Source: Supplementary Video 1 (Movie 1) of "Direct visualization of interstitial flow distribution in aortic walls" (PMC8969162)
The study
The authors excise mouse thoracic aortas (Slc:ddY, 8–11 weeks, adventitia removed), pressurize them ex vivo, introduce a fluorescent dye into the lumen, and use two-photon imaging to try to measure local interstitial flow in the wall.

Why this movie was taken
It shows the raw time-lapse data at four intraluminal pressures. Four panels, left to right: 40, 80, 120 and 160 mmHg. Red is the elastic laminas (mainly elastin autofluorescence, 420–460 nm); green is the uranine dye solution (495–540 nm). Each panel is a radial-circumferential section reconstructed from scans made from the outer side. In the paper's matching figure the outside of the aorta is at the top, the wall in the middle and the lumen at the bottom; the movie presumably has the same orientation. The bar at the top runs from 0 to 150 s; 151 frames, so about 1 s per frame (acquired every 2.7–3.5 s, probably interpolated). Time zero is probably the start of analysis, not valve opening. No scale bar.

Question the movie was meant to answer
How does the dye signal in the aortic wall change over time, if at all, and does this differ between pressures?

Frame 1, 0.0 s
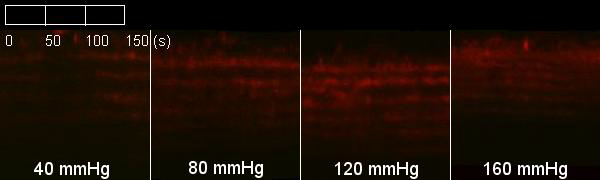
The mouse aortic wall is a layered, porous tube: in the media, elastic laminas alternate with smooth muscle cells embedded in collagen and proteoglycans, and endothelium lines the lumen. Luminal pressure stretches the laminas and also drives water outward across the endothelium, through fenestrae in the internal elastic lamina, and between the muscle cells. This interstitial flow carries solutes and, in other work, exerts shear that smooth muscle cells can sense. Uranine will act as the tracer here, but it is a small molecule that also diffuses quickly, so its arrival alone will not prove flow. With the adventitia removed, one outer resistance is missing.

For now the walls hold little or no detectable dye: the lumen side and the spaces between laminas are nearly dark, so this is close to a pre-arrival baseline. Elastin autofluorescence shows the laminas as roughly parallel circumferential bands, clearest at 80 and 120 mmHg and faint at 40. They fade toward the lumen, probably because deeper light is scattered, not because elastin is lacking. At 160 mmHg the laminas look more tightly packed, as expected if distension thins the wall and squeezes the interlamellar spaces, though without a scale bar this comparison is tentative.

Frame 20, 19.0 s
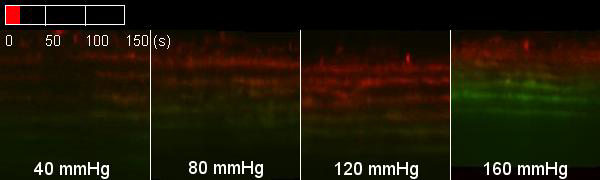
Dye has begun to enter the wall from the lumen side, most clearly at 160 mmHg. There, uranine signal appears near the innermost visible laminas by about 3 to 5 s, then strengthens and extends outward until 19 s, while the outermost layers still show mainly elastin. At 40, 80 and 120 mmHg the inner wall gains only a faint signal, from roughly 10 to 19 s. 120 mmHg is not clearly ahead of 80, so the response does not yet rise stepwise with pressure. The inner laminas at 160 mmHg also lose elastin signal as dye reaches them, which would fit uranine absorbing their blue light.

Greater pressure-driven convection through a thinner wall could explain the lead at 160 mmHg, but the lumen there also brightens more, so dye delivery or less light loss through thinner tissue may contribute. Diffusion alone could plausibly carry so small a molecule tens of micrometres in this time. The dye forms bands parallel to the laminas, suggesting layered partitioning or hindered passage. Bands brighter than the lumen need not mean higher concentration, since deeper light is attenuated.

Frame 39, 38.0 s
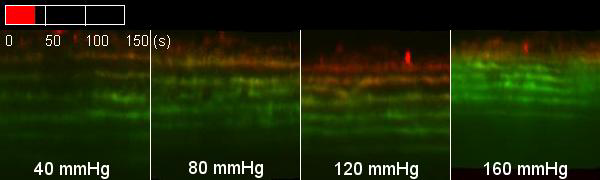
Uranine is now filling the media from the lumen outward at every pressure, and the wall is still loading. At 160 mmHg the middle layers keep brightening, and dye that first touched the outer laminas at about 20 s is strong there by 38 s, so tracer has crossed most of the wall. At 40 and 80 mmHg the inner and middle layers strengthen steadily, and the outer laminas take up their first dye from about 25 s at 80 and 32 s at 40. At 120 mmHg the inner layers keep pace, but the outer laminas begin only at about 33 s and still show mostly elastin. Outward spread therefore still does not rank by pressure; differences in dye delivery or between samples could contribute, and diffusion remains sufficient.

In every wall the inner laminas have lost roughly a fifth to a third of their elastin signal as dye arrived. The loss follows the dye, not the start of imaging, so absorption of elastin light by uranine fits better than bleaching.

Dye continues to concentrate in lamina-parallel bands, probably extracellular matrix beside or within the laminas. At 160 mmHg a dim patch between bright bands stays put as its surroundings fill, possibly a smooth muscle cell excluding the anionic dye.

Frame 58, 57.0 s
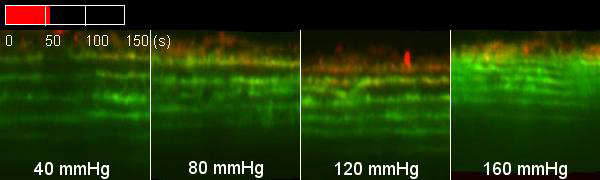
Uranine is now strengthening in the outer media at every pressure, and loading continues gradually. At 120 mmHg the outer laminas, mostly elastin signal at 38 s, more than double their dye signal, so that wall was delayed rather than closed to tracer. A slanting band joining neighbouring laminas there also brightens, perhaps an oblique elastin or matrix connection; whether it carries radial flow is unknown. At 40 and 80 mmHg, dye builds in inner, middle and outer bands together. Small dark patches at 80 mmHg brighten more slowly than their surroundings and stay distinct, consistent with cells that hinder or exclude dye.

At 160 mmHg the gain has shifted to the outer media and outermost laminas, while the innermost bands now rise by only about a tenth and the gaps between bands fill. This suggests the inner wall is nearing balance with its supply, although dye accumulating above could also absorb light from deeper layers. The whole wall there also sinks slightly toward the lumen side, by about a quarter of a lamina spacing, perhaps slow creep or drift of the vessel. Convection and diffusion would both give this outward sequence.

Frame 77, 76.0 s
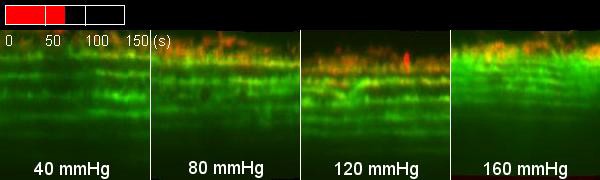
Uranine is now loading the outermost wall while the innermost media gains more slowly, as expected when tracer that entered from the lumen nears the outer surface. At 40 mmHg the outer laminas gain dye strongly, and the spaces between them fill as well. At 80 and 120 mmHg the irregular tissue outside the laminas, perhaps leftover adventitia, also gains dye, while the middle bands still rise by about a fifth and the innermost by roughly a tenth to a sixth. From here dye can probably escape into the surrounding bath, so a steady gradient could persist.

At 160 mmHg the innermost bands have levelled off, the middle bands still rise slightly and the outer laminas brighten most. The bands lose contrast because the interlamellar spaces fill, not because the bands dim.

In the outermost tissue of all four walls the elastin-channel signal is also rising. Dye should not raise elastin emission, so the cause is unclear.

The dim column at 40 mmHg crosses successive laminas, so it is more likely shadowing by overlying tissue than a local block to transport. Late outer loading still does not separate convection from diffusion.

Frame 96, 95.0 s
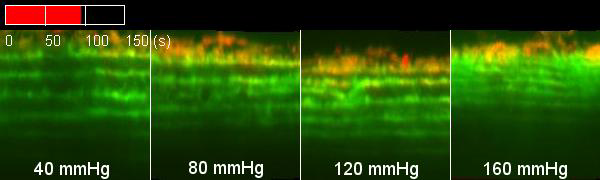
Dye loading is slowing from the lumen side outward: over these 19 s the innermost bands at 40, 80 and 120 mmHg gain only about 3 to 7 per cent, while the outer laminas still gain roughly 10 to 30 per cent, most at 120 mmHg. The inner wall is therefore close to balance with its supply while the outer wall is not. This could be approach to a steady gradient with loss to the bath, or simple equilibration with the luminal dye, so it says little about flow speed; the earlier filling is more informative.

At 160 mmHg dye signal reaches its maximum through the middle and outer media, and the innermost bands are flat or barely lower. Band contrast keeps falling as the interlamellar spaces fill, and the same softening is visible in the other walls.

Outside the 120 mmHg wall a faint dye signal is building, as expected if tracer is leaving into the bath, although leakage elsewhere would also supply it.

The small dark patches at 80 mmHg remain dimmer than their surroundings, which still fits cells that hinder or exclude dye. Persistence of the dim column at 40 mmHg still fits shadowing.

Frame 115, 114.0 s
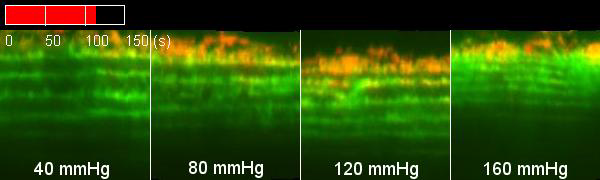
Dye exchange in the inner and middle media is now near steady state at 40, 80 and 120 mmHg, with changes of only a few per cent, while the outer laminas at 40 and 120 mmHg and the tissue outside the laminas still gain. Continued entry balanced by loss to the bath would give this, but so would simple equilibration, so the stability does not reveal flow. Dye signal outside the 120 mmHg wall keeps growing although most of the wall has levelled, which fits tracer escaping better than light scattered from the wall.

At 120 mmHg the outermost tissue changes most: its elastin-channel and dye signals broaden and strengthen, continuing the earlier gradual rise with a further step near 105 s, while the deeper bands and oblique connection keep their arrangement. New dye alone should not raise elastin autofluorescence, so another change in that tissue, or in how its signal is recorded, must contribute.

At 160 mmHg the media begins to dim, by about 2 to 3 per cent at every depth, while the outermost tissue still gains dye. The wall also starts to move back outward. A similar loss at all depths fits falling supply, bleaching or absorption by the dye now above, and does not demonstrate washout by flow.

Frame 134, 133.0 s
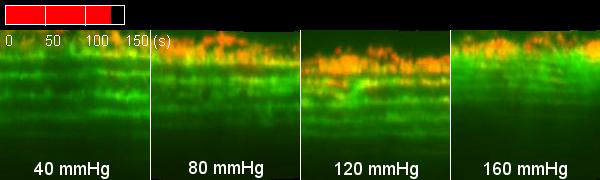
Dye distribution in most of the media is holding near steady state at 40, 80 and 120 mmHg. The lamina-parallel bands and the oblique connection at 120 mmHg keep their places and nearly their brightness, and the dark patches at 80 mmHg remain dimmer than their surroundings. Only the outermost laminas at 40 and 120 mmHg still gain, by about 5 to 7 per cent. The outermost tissue at 120 mmHg continues to strengthen in both signals, and dye outside that wall keeps accumulating, so the outer boundary has not reached a steady state.

The wall at 160 mmHg is still changing: uranine signal falls by about 4 to 7 per cent through the inner, middle and outer media as the wall moves a little farther outward, while the outermost tissue still gains some dye. Following the same laminas as they move shows that the shift alone does not cause the dimming. Bleaching alone seems less likely if laser exposure was similar, because the other walls do not fade. Falling luminal dye with continued outward loss would fit, as would absorption by dye in the outer tissue and bath. Either way, this late fading cannot be converted into a flow speed.

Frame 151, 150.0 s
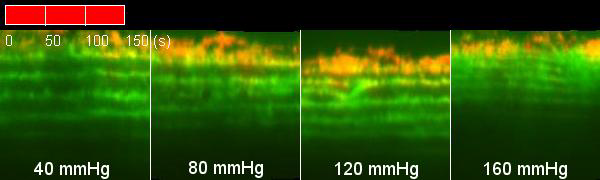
Dye exchange ends near steady state through the inner and middle media at 40, 80 and 120 mmHg: the lamina-parallel bands and the oblique connection at 120 mmHg hold, and the patches at 80 mmHg stay dimmer than their surroundings. Dye signal outside the 120 mmHg wall is still rising while the wall itself is steady, which fits tracer collecting in the bath better than scattered light.

At 160 mmHg, uranine signal fades by a few per cent more through the media. Much of the outer elastin signal also looks a little weaker as the wall moves slightly outward. Falling dye supply should not lower autofluorescence, so absorption by overlying dye, tissue movement or bleaching probably contributes.

Over the movie, the inner media loaded within about a minute, but the outer wall kept gaining dye much longer at 40, 80 and 120 mmHg; only the 160 mmHg media peaked and then faded. That wall led, but 40, 80 and 120 mmHg did not rank by pressure. The sequence shows outward transport; separating flow from diffusion needs a fitted transport model, luminal dye history and replicate aortas.

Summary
The aortic media is a layered porous wall in which elastic laminas alternate with smooth muscle cells and matrix. Luminal pressure can drive water and solutes outward through it, while uranine, a small molecule, also diffuses. At 0 s the wall showed mainly elastin autofluorescence. Dye entered from the lumen side, visibly at 160 mmHg from about 3 to 5 s and faintly at the other pressures from about 10 to 19 s. First dye reached the outer laminas at about 20 s at 160 mmHg, 25 s at 80, 32 s at 40 and 33 s at 120 mmHg, where it then built up most slowly. By 76 s dye had reached the outer wall at every pressure, mostly in lamina-parallel bands.

Loading then slowed from the inside outward. At 40, 80 and 120 mmHg the inner and middle bands levelled without fading, while the outermost wall kept gaining and dye signal collected outside the 120 mmHg wall to the end. The 160 mmHg media peaked at about 75 to 95 s, then lost roughly a tenth of its signal at every depth. Bands softened in all walls as the spaces between laminas filled.

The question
The dye signal does change. It rises from the lumen side outward, mostly over the first minute in the inner media (0, 38 and 76 s) and for longer in the outer wall, then levels off, or declines slowly at 160 mmHg (114 and 150 s). The movie answers this part clearly.

Whether the change depends on pressure is only partly answered. At 38 s the 160 mmHg wall is clearly ahead, but 120 mmHg lags in its outer laminas, so the response does not rise stepwise. One aorta or region per panel, unknown dye delivery and different optical depths could all produce such differences. Local flow speed is not answered by eye: diffusion would give the same outward sequence, so a fitted transport model is needed.

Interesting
1. Uranine forms bands along the laminas, with patches at 80 mmHg that brighten but stay dimmer than their surroundings. Matrix may hold dye while muscle cells hinder or exclude it; blurred light from neighbours could account for the signal inside the patches. I am moderately confident of the pattern, less of its cause. Nuclear and membrane labels, plus an inert dextran tracer, would test it.

2. The elastin channel changes in opposite directions. Inner laminas lose roughly a fifth to a third of their signal as dye reaches them, earliest at 160 mmHg, which fits uranine absorbing elastin light better than bleaching. The outermost tissue gains signal at all four pressures, mostly after about 40 to 60 s. Simple crosstalk does not fit well, because the dye-rich media shows no such gain, and the laminas at 40, 80 and 120 mmHg shift too little for radial creep to explain it easily. I am confident of both changes, not of their causes. A dye-free pressurized aorta and a single-dye control would separate these.

3. An oblique band joins neighbouring laminas at 120 mmHg and takes up dye. It may be an interlaminar elastin strut or a matrix path for radial transport; my confidence is low. Three-dimensional elastin and collagen imaging, with local bleaching of the dye to follow its recovery, would test this.

4. The 160 mmHg wall sinks by about half a lamina spacing up to about 85 s, then moves most of the way back. Slow creep, a pressure change or stage drift could do this. I am confident of the motion, not its cause; tracking diameter and pressure together would tell.

